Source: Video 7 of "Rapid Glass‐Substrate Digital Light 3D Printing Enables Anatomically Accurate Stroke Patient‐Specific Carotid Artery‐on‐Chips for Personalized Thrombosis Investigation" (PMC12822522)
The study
The authors mould small PDMS channels from the CT angiography scans of stroke patients' carotid arteries, line them with human umbilical vein endothelial cells and perfuse them with human donor blood to study clotting.

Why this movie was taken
It is part of the localized injury model for patient #3-B, whose right carotid has an ulcerated plaque. A 355 nm pulsed laser injures a few endothelial cells at the site matching the ulcer; recalcified blood is then perfused. Left panel: thrombotic side, with an arrow to the laser ablation site. Right panel: contralateral healthy side, apparently without laser injury (not stated for the movie). Green: endothelial cells (CD31). White: platelets (anti-CD41). Confocal imaging; in the matching figure, flow runs from bottom to top at a bulk shear rate of 830 per second. The printed clock ends at 0:10:06, about 10 min. Scale bar 200 µm. The movie opens with a title card.

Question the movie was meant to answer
Where and when do platelets appear in each channel, and how do they behave over time?

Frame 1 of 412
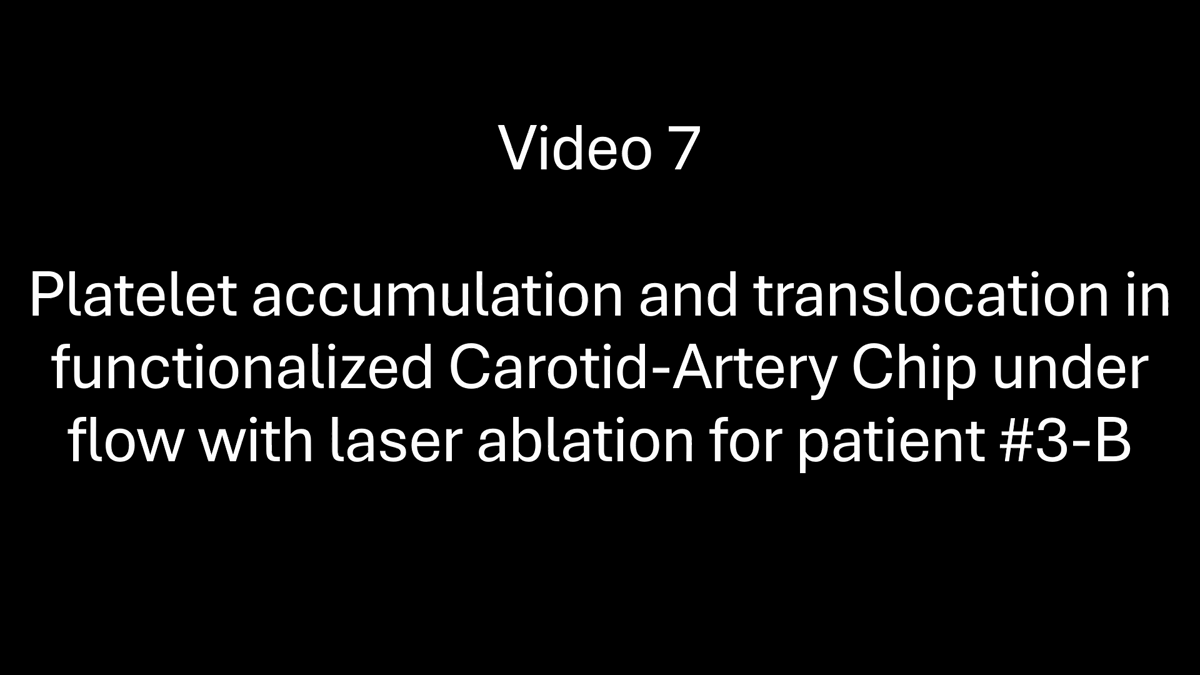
The system is a living vessel lining exposed to flowing human blood: umbilical vein endothelial cells, marked by CD31 at their contacts, coat a channel moulded from the carotid of a stroke patient, and donor platelets, marked by anti-CD41 (the αIIb integrin subunit), pass over them. Intact endothelium is known to keep platelets quiescent by releasing nitric oxide and prostacyclin, by degrading ADP, by restraining thrombin, and by covering the adhesive matrix. Killing a few cells with the laser should remove that protection locally, much as a plaque ulcer does. In other systems, platelets at arterial shear are first slowed by GPIbα binding to von Willebrand factor, then held by activated integrins, while ADP, thromboxane and thrombin recruit more. Because the blood is recalcified, thrombin and fibrin can form too, although neither is labelled here.

The experiment asks whether platelets gather at the ablation site, when they do so, and whether they stay or move, compared with the contralateral healthy-side channel. The title names both "accumulation and translocation", so some platelets presumably shift along the surface instead of arresting for good. This frame is only the title card, so it shows neither endothelium nor platelets, and the starting state of both channels is still unknown.

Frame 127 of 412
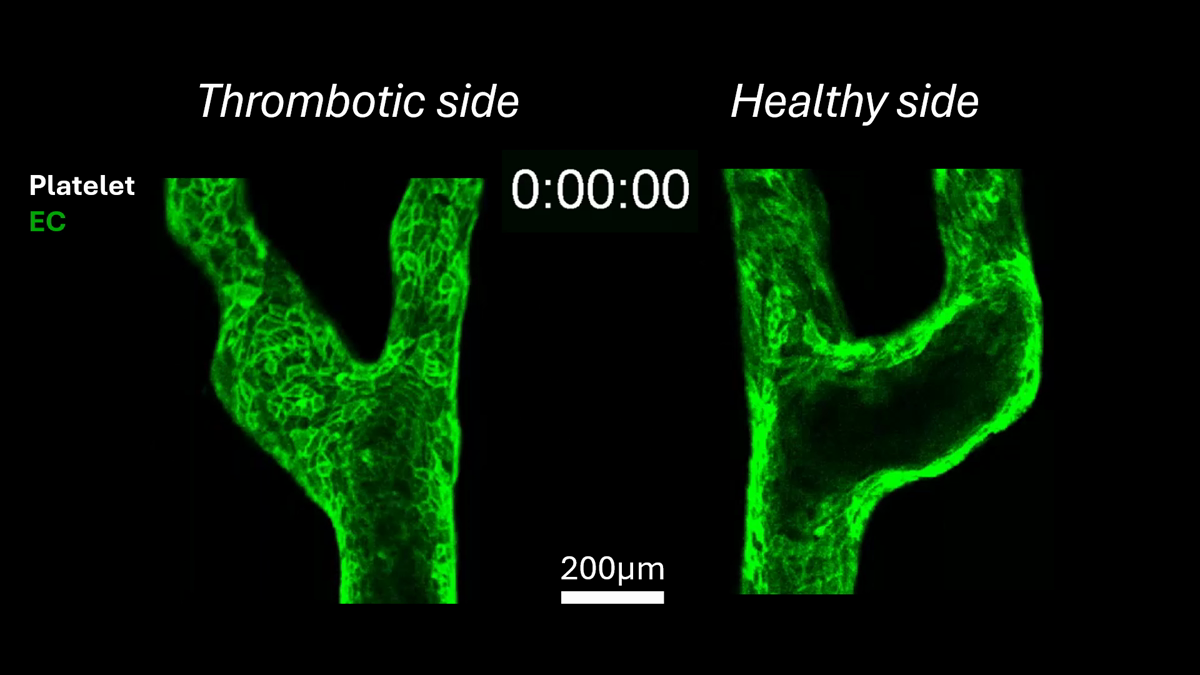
At clock zero the endothelium lines both carotid bifurcations and holds no detectable platelets, so any anti-CD41 signal that appears later will have come from the perfused blood. CD31 outlines closely packed, mostly polygonal cells in the bulb and branches of the thrombotic-side channel. Such continuous contacts are what a lining needs to keep platelets from the adhesive surface beneath. In the healthy-side branches many cells look more elongated along the vessel, perhaps because of wall curvature or flow during culture; the movie cannot tell which.

The weak CD31 signal across the healthy-side bulb and the thrombotic-side trunk probably reflects a focal plane passing through the open lumen, so it should not be read as bare wall, though patchy coverage is not excluded. No ablation site is marked yet, and I cannot pick out an obvious gap from a few killed cells. Laser damage could leave CD31 in place while still making the surface adhesive.

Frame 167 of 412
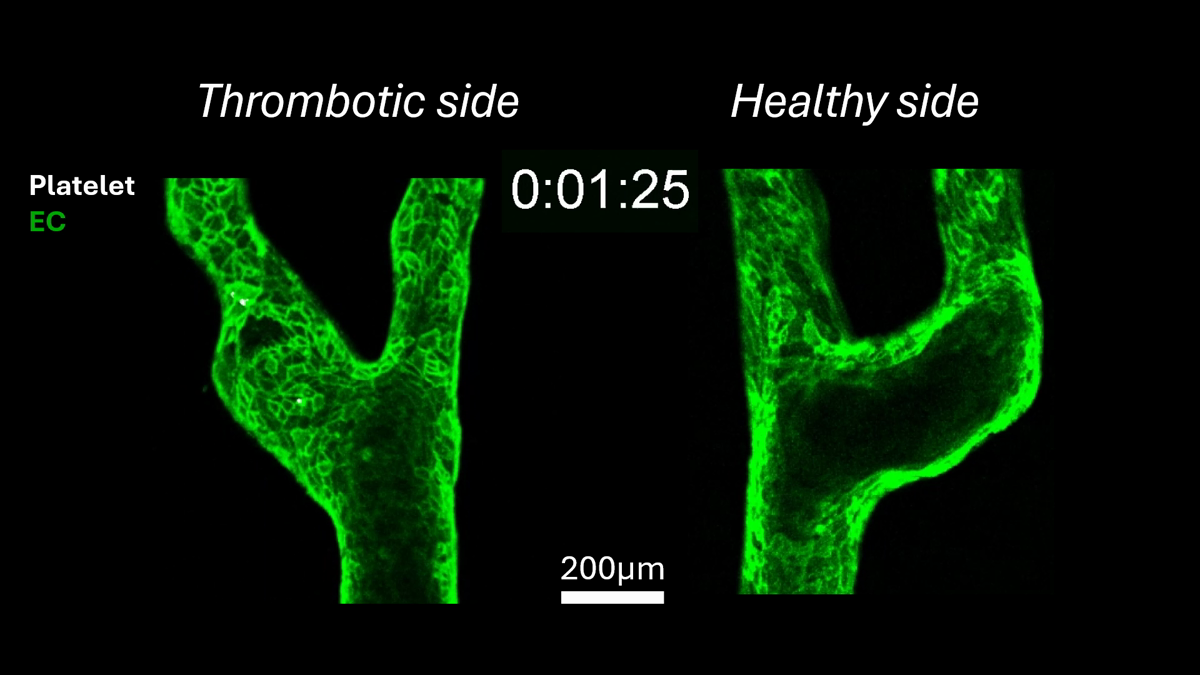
The endothelium has lost a patch of cells, and the first platelets are arresting beside it. By 7 s a CD31-free gap roughly 80 µm wide, enough for several cells, opens in the upper bulb of the thrombotic side, while the bulb and branches around it keep the same cells. It is very probably the laser injury, so the clock-zero view seems to show this lining before ablation.

Platelets are already present in the first view of the gap, so the delay from injury to capture cannot be read. They settle about 35 to 40 µm to its branch side, downstream if flow runs as in the matching figure, on cells that still show CD31. The gap itself stays almost free of anti-CD41 apart from one spot at 0:46. This cluster changes shape without steady enlargement, suggesting that binding and detachment nearly balance; two spots near the rim at 0:33 are gone by the next view. Damaged cells there may be presenting von Willebrand factor, with ADP or thrombin carried downstream; neither is labelled. A small second deposit holds its place upstream in the bulb, roughly 120 µm from the gap, so adhesion is not confined to the injury.

The faint CD31 texture inside the gap from 1:18 is not healing, because both linings gain fine detail at that same moment, an imaging change. The healthy-side lining shows no clear platelet deposit.

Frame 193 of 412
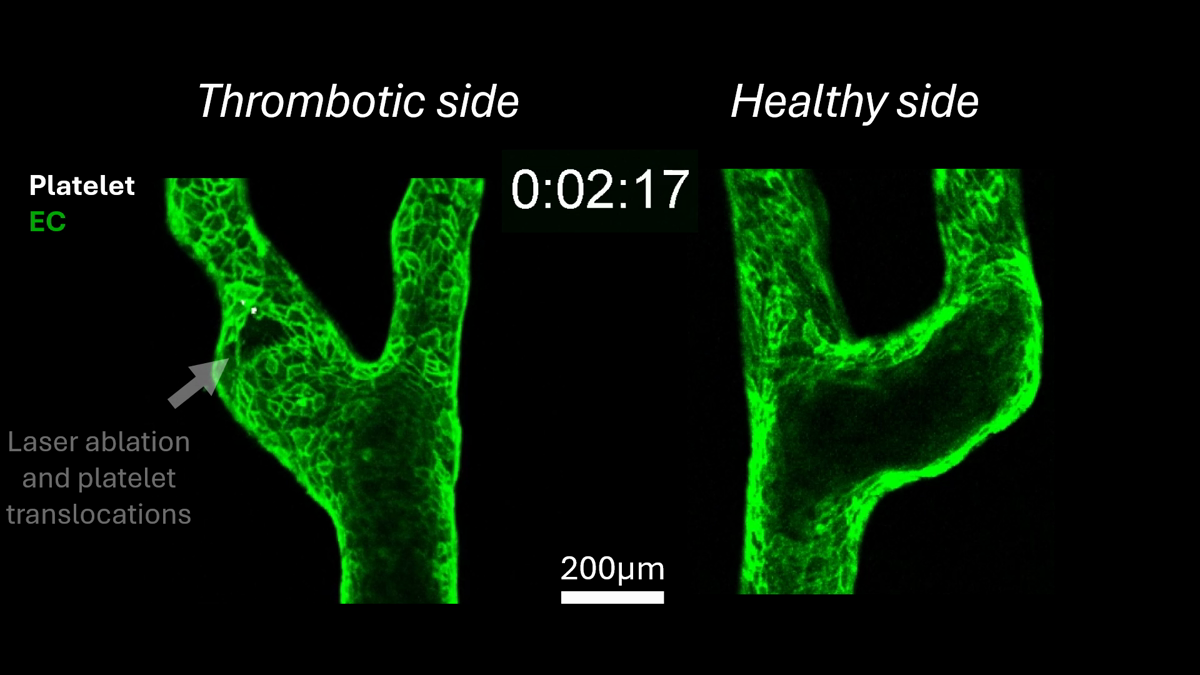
Platelets keep exchanging and shifting along the branch-side margin of the injury instead of building a solid thrombus. The on-screen label now confirms that the CD31-free gap is the laser site. By 1:44 a second anti-CD41 deposit has arrived right at the gap's edge, and by 2:17 a deposit lies roughly 15 µm nearer the branch, downstream if flow is as in the matching figure. The rim is empty at 2:04, however, so this is not one unbroken creep. Around it, smaller platelet spots appear and vanish between views, so total coverage does not climb.

Translocation could still contribute: GPIbα bonds to von Willebrand factor probably form and break under shear, with too little integrin activation for firm arrest. Loss of one platelet and capture of another a little farther along fits the empty view at least as well.

The deposit upstream in the bulb vanishes from 1:38 to 1:51, returns by 1:57, and is missing again at 2:17, each time within about 2 µm of the same point. Either one small sticky spot keeps recapturing platelets, or a resident platelet flickers around the display cutoff. The gap stays open. The healthy-side lining still holds no visible platelets.

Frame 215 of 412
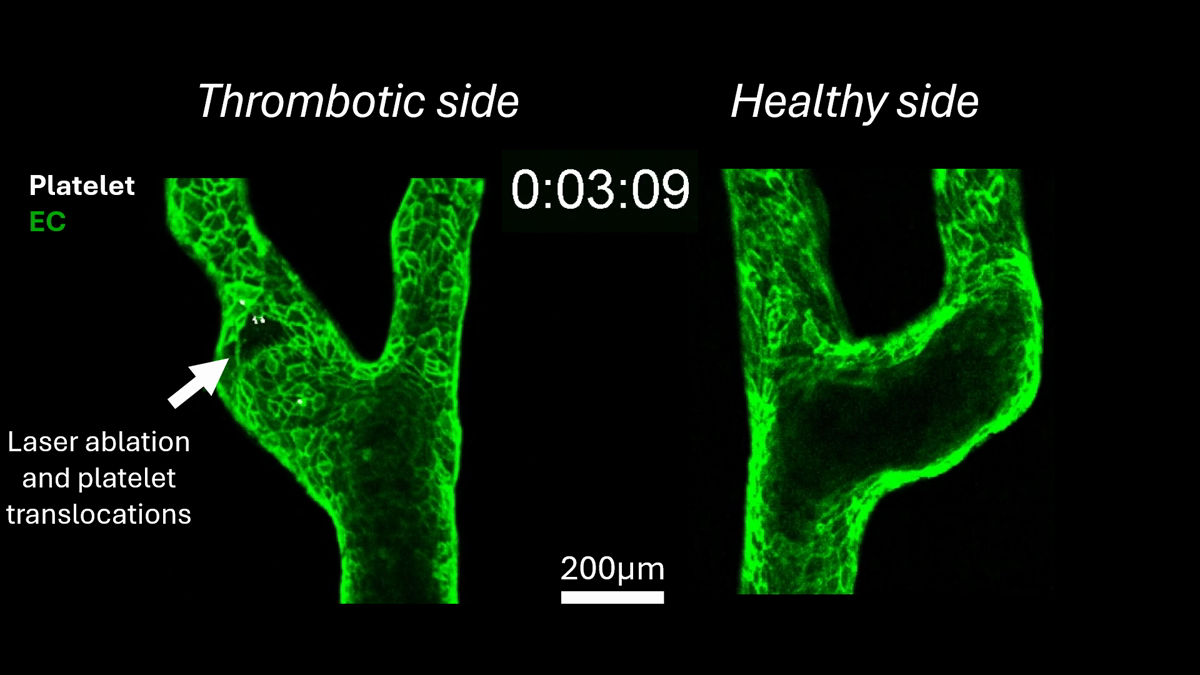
One small platelet deposit holds its position on the branch side of the injury, while platelets just upstream, at the gap's rim, keep turning over. The held deposit occupies the same point from 2:17 to 3:09, missing only at 3:03, which suggests firmer bonds there, probably activated integrins, although repeated capture at one sticky spot would look the same.

By 2:36 the rim platelets form a short chain toward that deposit. By 2:43 new anti-CD41 spots lie about 20 µm back toward the gap. If flow is as in the matching figure, that step runs upstream, so fresh capture explains it better than translocation. The new group stretches, shrinks and reappears as a cluster by 3:09, with no lasting increase in size. Platelets now touch the gap's edge, yet most of the exposed patch stays free of them, so CD31 loss alone does not predict adhesion.

The upstream bulb deposit is back at its earlier point from 2:23 and also misses only the 3:03 view. A dropout shared by two separate sites while the rim signal remains is a reason not to read a single missing view as detachment. The healthy-side lining shows one faint spot at 2:50, gone in the next view, and no lasting deposit.

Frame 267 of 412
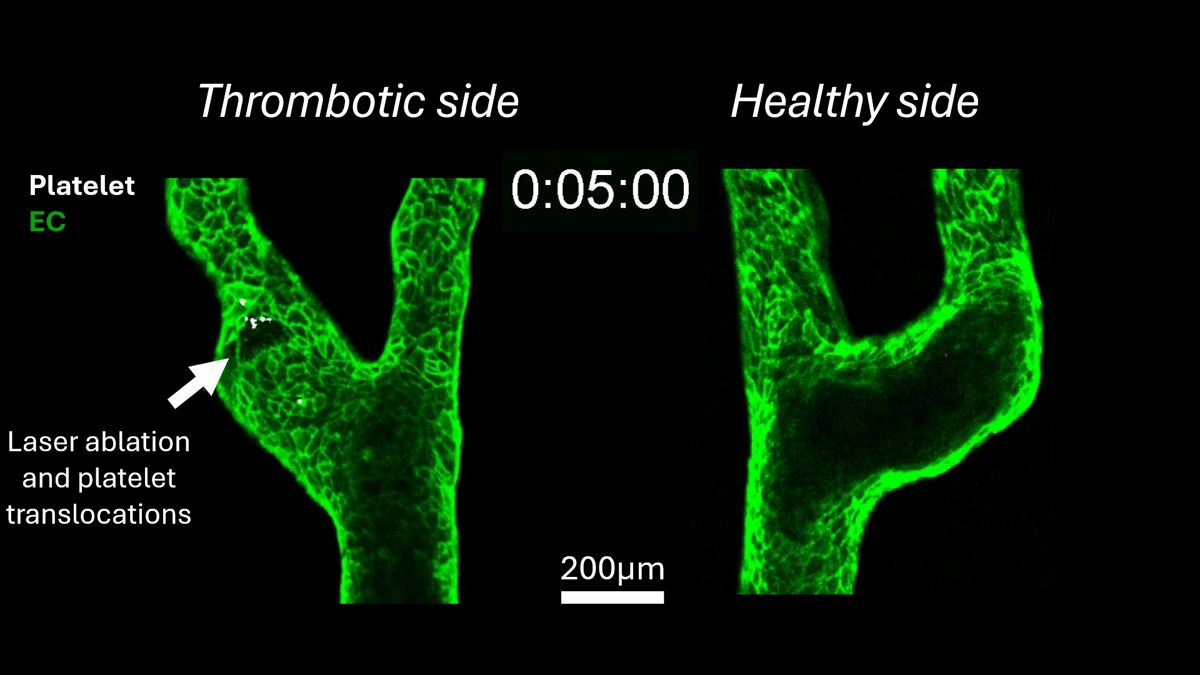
The platelets at the injury go through a full cycle of build-up, loss and recapture, so the rim aggregate is weakly anchored. From 3:09 to 3:42 they join into a strand linking the gap's rim to the branch-side deposit, the largest cluster of this interval. By 4:01 it has broken into separate spots, and from 4:21 to 4:34, three successive views, the rim is bare. The upstream bulb deposit is still visible then, so the label has not failed; the platelets probably detached under shear.

The branch-side deposit behaves differently: it is missing at 4:21 but back at the same point by 4:27, so it is either quickly recaptured or never fully lost. Firm arrest there remains possible. Rim platelets return by 4:40 and form a short row by 5:00. The wall there evidently stays adhesive, perhaps through von Willebrand factor, while platelet-to-platelet bonds and any fibrin are too weak to hold the mass.

In the healthy-side branches and bulb, faint spots or streaks appear in single views, clearest at 4:40 as a streak along one branch. They are probably platelets passing or briefly tethered; nothing accumulates there.

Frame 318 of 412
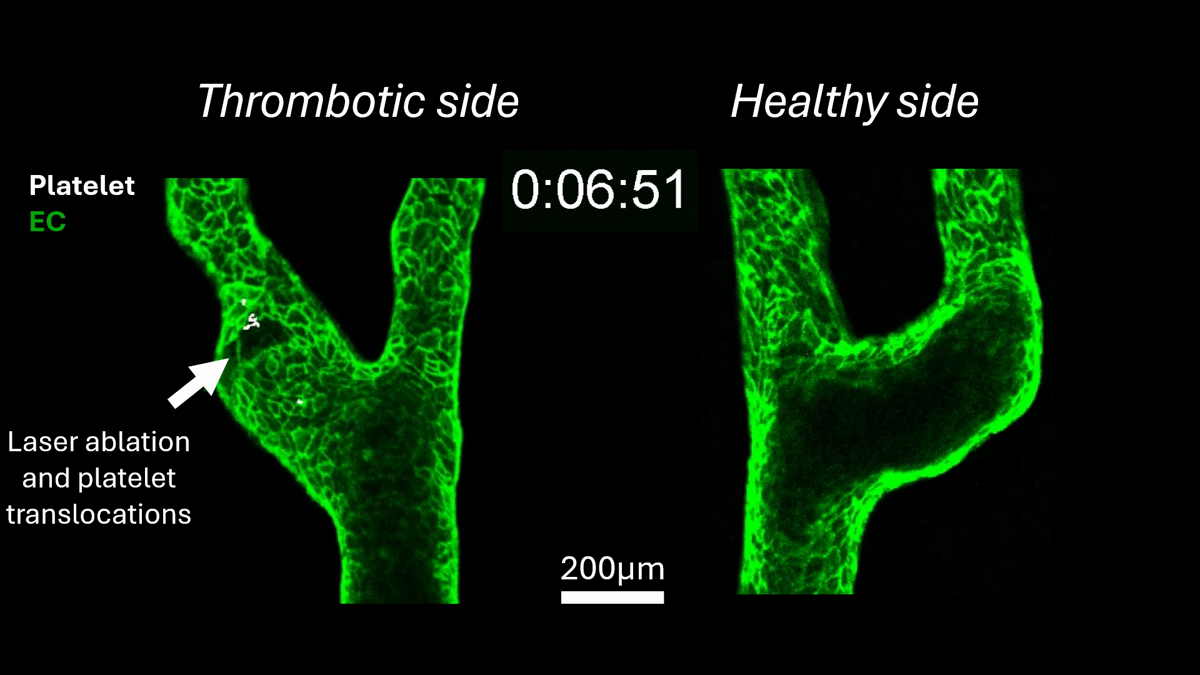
The injured margin goes through another cycle of platelet capture and loss, again without building a lasting thrombus. Between 5:00 and 5:32 the row along the gap's rim gathers into a denser cluster. It loosens by 5:52, and by 6:12 only two small anti-CD41 spots remain. Platelets are back at the rim by 6:31, and at 6:51 they form a short, crooked chain there, with a separate spot on the branch side.

Because the recovery takes only about 20 s and occurs at the same margin, the adhesive wall probably outlasts the platelets it holds. Fresh capture explains this better than one aggregate sliding along, although views this far apart cannot track single platelets. Nearly 7 min in, recalcified blood has not visibly stabilised the mass, so any local thrombin and fibrin seem insufficient to anchor it.

Most of the gap stays open and platelet-free. A small deposit persists in the upstream bulb, while the healthy-side lining shows no accumulation.

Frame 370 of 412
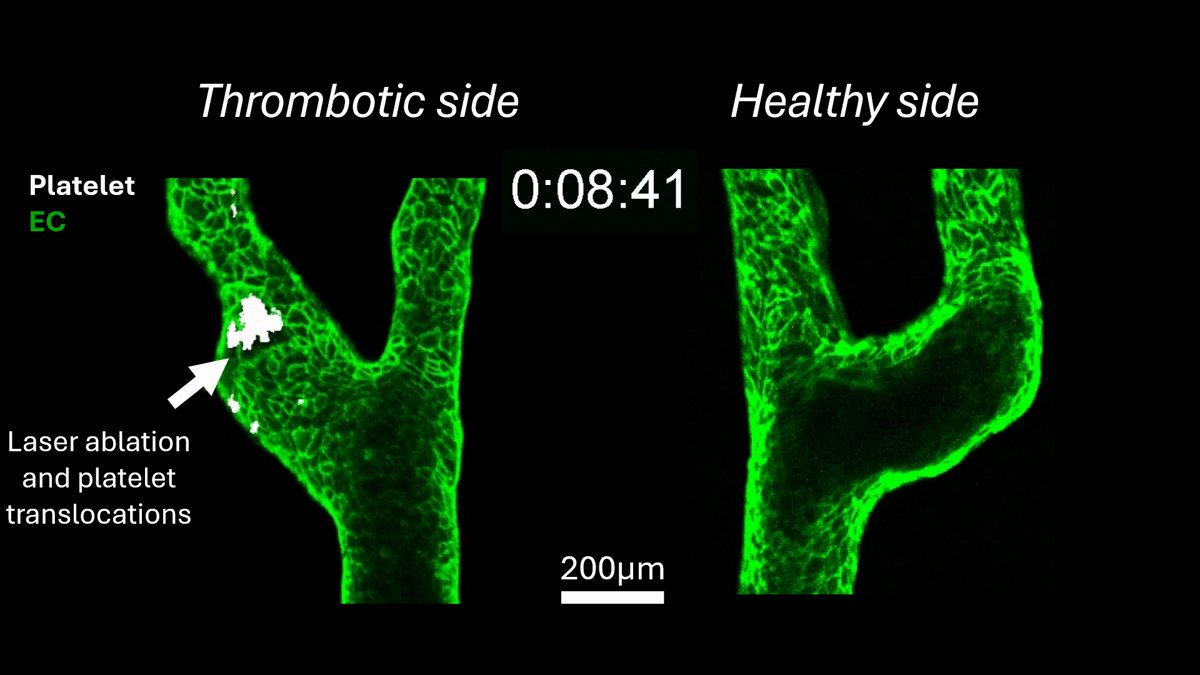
The injury has switched from repeated platelet loss to sustained thrombus growth. From 6:51 to 7:23 platelets gather into branching strands along the rim. By 8:02 these have merged into one mass, which thickens to roughly 110 µm across by 8:41, with its area rising more than tenfold. It covers about two thirds of the gap, yet more than half of it lies over neighbouring CD31-positive cells on the branch side. No collapse interrupts this growth, so capture and cohesion now outpace detachment.

The delay fits thrombin building up, activating integrins and perhaps laying down fibrin; ADP and thromboxane feedback alone could also do it, and none is labelled. In the same study's Video 6, with no laser injury stated, fibrin and platelets appear together only after about 7.5 min at 10 mM recalcification, and no comparable burst occurs at 2 mM. In recalcified blood over collagen, fibrin lags by about 4 min (PMC12938410). The timing here may therefore be set by the recalcified blood as much as by the wound.

From 7:23 platelets also adhere along the bulb's outer wall, apparently upstream, forming two growing deposits by 8:41, as a change in the blood would predict; slow local flow may help. Platelet spots in the branch change position between views, so they may be passing or shed fragments. The healthy-side lining gains no lasting deposit.

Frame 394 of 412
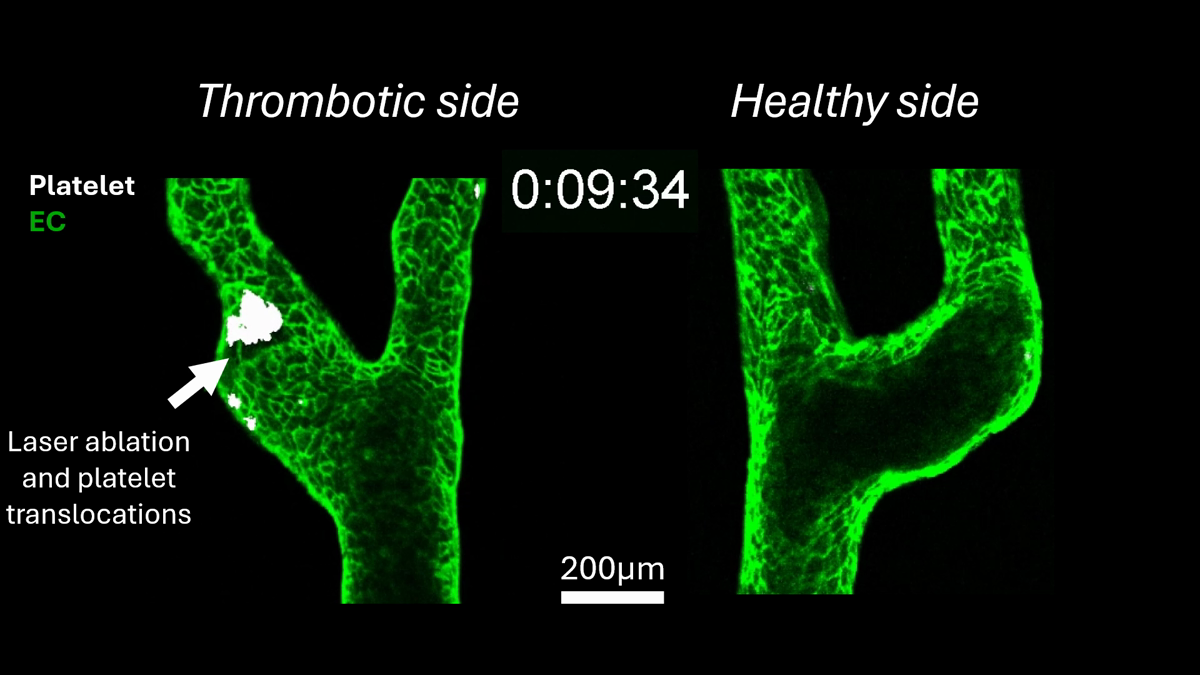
The thrombus consolidates at first and then begins to yield to the flow. Platelets fill the notches in its ragged outline, so by 9:34 it is a denser mass about 110 µm across, only some 15% larger in area than at 8:41. It has not broken up, unlike the early clusters, which supports stronger cohesion. New capture and integrin-driven tightening, perhaps with fibrin, could both contribute; the saturated anti-CD41 signal hides internal packing.

From about 9:21, however, its upstream edge withdraws and the mass extends toward the branch. Its cover of the gap falls from about three quarters at 9:14 to two thirds at 9:34, while cover of the neighbouring cells grows. Cohesion therefore seems to be outpacing anchorage to the wall.

Platelets are also adhering farther from the injury. The two outer-wall deposits stop growing clearly and inch about 5 to 12 µm toward the branch. A new deposit appears from about 9:01 near the end of the opposite branch and enlarges by 9:34. That branch is not directly downstream of the ablation, so rising reactivity of the recalcified blood or a local lining defect is more likely than signals from the wound.

The healthy side is no longer platelet-free: faint spots build from about 9:08 in one branch and on the bulb's outer wall. These are tiny, so intact endothelium still largely restrains adhesion.

